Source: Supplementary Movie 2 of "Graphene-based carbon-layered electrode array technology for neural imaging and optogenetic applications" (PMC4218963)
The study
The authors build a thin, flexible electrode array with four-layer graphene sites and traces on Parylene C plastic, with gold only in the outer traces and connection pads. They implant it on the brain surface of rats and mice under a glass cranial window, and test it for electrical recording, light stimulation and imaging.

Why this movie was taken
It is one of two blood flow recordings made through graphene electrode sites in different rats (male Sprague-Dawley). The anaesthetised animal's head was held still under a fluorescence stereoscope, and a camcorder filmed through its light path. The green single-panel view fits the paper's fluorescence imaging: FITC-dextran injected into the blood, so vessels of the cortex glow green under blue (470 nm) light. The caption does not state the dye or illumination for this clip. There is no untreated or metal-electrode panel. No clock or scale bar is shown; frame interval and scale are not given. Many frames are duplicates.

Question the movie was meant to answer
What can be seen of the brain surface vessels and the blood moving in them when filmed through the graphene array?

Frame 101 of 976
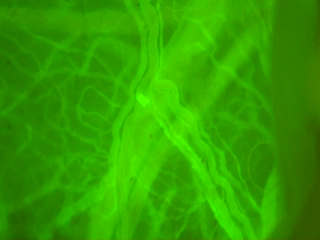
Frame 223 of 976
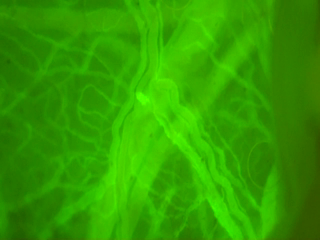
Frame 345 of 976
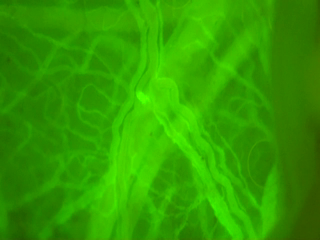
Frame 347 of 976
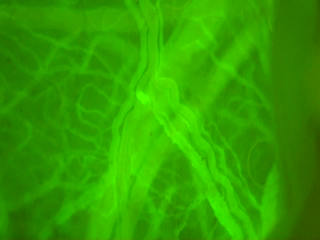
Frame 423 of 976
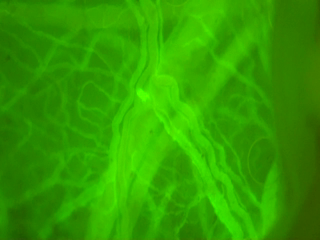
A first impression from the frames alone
A deep vessel layer moves with a heartbeat-like rhythm while the vessels and ring above it barely follow. Frame measurements in the notes show the band sliding by a few hundredths of its breadth about once every five file frames. Both margins move the same way, while the sharp vessels and ring hardly move. A weaker wobble near 35 frames could be breathing. It is established that cardiac and respiratory pressure moves brain inside the skull. The inference is that the sharp layer is coupled to the dura, window or array, and the brain slides beneath it. The same rhythm could then read out pulse and breathing from imaging alone, and show how tightly the implant layer is tied to the brain. Only about half the frames are distinct, so the rhythm has roughly 2.5 new images per cycle. The period is close to the sampling limit and could be aliased.

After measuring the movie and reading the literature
Brain vessels throb beneath a still implant layer
In one film of a rat's brain taken through a clear electrode sheet, several blurred vessels, probably deeper, shift by a fraction of a pixel about once every five frames, probably with the heartbeat, while the sharp vessels and electrode outline stay almost still.

The causes cannot be tested in this film: there is no ECG, frame rate, scale or depth information, and the one other film opened does not show the effect (0 of 1), although an injected 0.1 px motion was recovered there. What follows concerns one rat.

The film shows two vessel networks at different sharpness: a crisp bundle with a thin ring, and blurred vessels behind them. The first reader said a blurred band shifts about once every five file frames while the crisp layer stays put. The pixels support that. After removing a 9-pixel drift and registering on the crisp vessels, the crisp layer shows no motion above noise (0.002 and 0.011 px against 0.008). The band's right edge moves 0.32 px and its left edge 0.15 px, in phase, in four of four quarters of the film. Five of seven sampled blurred sites move, with one shared phase; two on a broad upper-right vessel do not. Overall 284 of 1386 overlapping blocks move coherently; none do at 11 of 13 other frequencies, and one of the two exceptions fits the folded harmonic. A frame-repeat or compression pattern would not spare the sharpest edges. The 'breathing' wobble is not supported: 0 of 1386 blocks.

The best reading is that each heartbeat displaces cortical vessels beneath a layer held by the array, window or scar. Depth is inferred from blur alone. At an assumed 30 frames per second the rhythm would be about 360 per minute, inside the isoflurane range for rats but above that under isoflurane with medetomidine. The waveform is pulse-like. Against the heart, the rhythm is as steady as a metronome within noise, almost exactly one fifth of the frame rate, and the film also carries a separate camera vibration, so an external pump remains possible. Small residual fits on the straight border and sharp vertical bundle (0.02-0.06 px) and scattered phases in the middle rows are untidy.

Sliding of a whole layer is less certain than motion of separate vessels. The band moves two to three times more than others, and one common shift explains only 63% of the field.

The passages, Figs 5 and 6 and the supplement of the paper do not mention the effect; it says only that heads were stabilised against breathing artefacts. Heartbeat-driven micromotion of brain against implants is established, as is cardiac artery wall motion. What remains is an optical view of it beneath a surface array in one animal. A repeat needs ECG, a faster known frame rate and depth-resolved imaging.

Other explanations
1. Frame duplication, pulldown or compression pattern (5%). For: frequency almost exactly 1/5. Against: it should hit the high-contrast sharp vessels most, but they are still; the fit and slow phase drift put it slightly off 0.2.
2. External vibration or a pump shaking softer tissue (15-20%). For: metronomic tone; a second vibration is present (0.1739). Against: pulse-like waveform; no motion of the sharp layer in the camera frame. Needs ECG; not testable here.
3. Individual vessels pulsing or bending, without a sliding layer (about 35%, compatible with heart drive). For: the band moves 2-3 times more than others, 2 of 7 blurred sites do not move, a single translation explains only 63%, and the band's margins differ twofold. Against: separate vessels share phase, and edges are antisymmetric.
4. Vertical pulsation, tilt or refraction at the window appearing as lateral shift (10-15%). Not testable without depth data.
5. Registration residue. Rejected as the main cause: opposite-phase motion of sharp vessels in the first map vanished after registering on the sharp layer.

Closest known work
Nearest opened: PMC8770436, a modelling paper citing measured rodent brain micromotion of 1-4 um with vascular pulsation and 2-25 um with respiration. Same: heart-driven brain displacement relative to a fixed implant. Differs: penetrating probes, no imaging through a surface array. Left as new: only an optical view of the differential motion under a surface array, in one rat. The original Gilletti & Muthuswamy 2006 was not opened.
- PMC13152982 (opened): cardiac and respiratory pulsation maps in anaesthetised rat brain by MRI with ECG. Differs: MRI signal, no vessel-layer motion.
- PMC7771676 (opened): models wall expansion plus rigid motion of arteries in perivascular flow. Same: arteries translating at the pulse. Differs: simulation.
- PMC6242982 (opened): cardiac-cycle pial artery wall motion in mice, with ECG. Differs: diameter change; rigid shifts are registered out.
- PMC11969196 (not opened; abstract): brain pulsation known since antiquity.
- Schendel 2013 and 2014 (not opened; references in PMC6356841): vessel growth and meningeal response around micro-ECoG arrays, a lead for what the upper layer is.

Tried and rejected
- Breathing rhythm near 35 frames: 0 of 1386 blocks.
- Whole-image spectrum as evidence: dominated by drift and exposure steps.
- First map's opposite motion of sharp vessels: registration residue.
- 0.1739 line as physiology: row-dependent phase, so camera vibration.
- Heart-rate variability as proof of heart: none detectable.
- Rolling-shutter test of aliasing: right sign, but weak outside the band.
- All blurred vessels moving as one sheet: 2 of 7 sites still, single-translation fit 63%.
- Movie 1: 1/12 line read as codec group pattern; 0.157 line without clear layer motion.

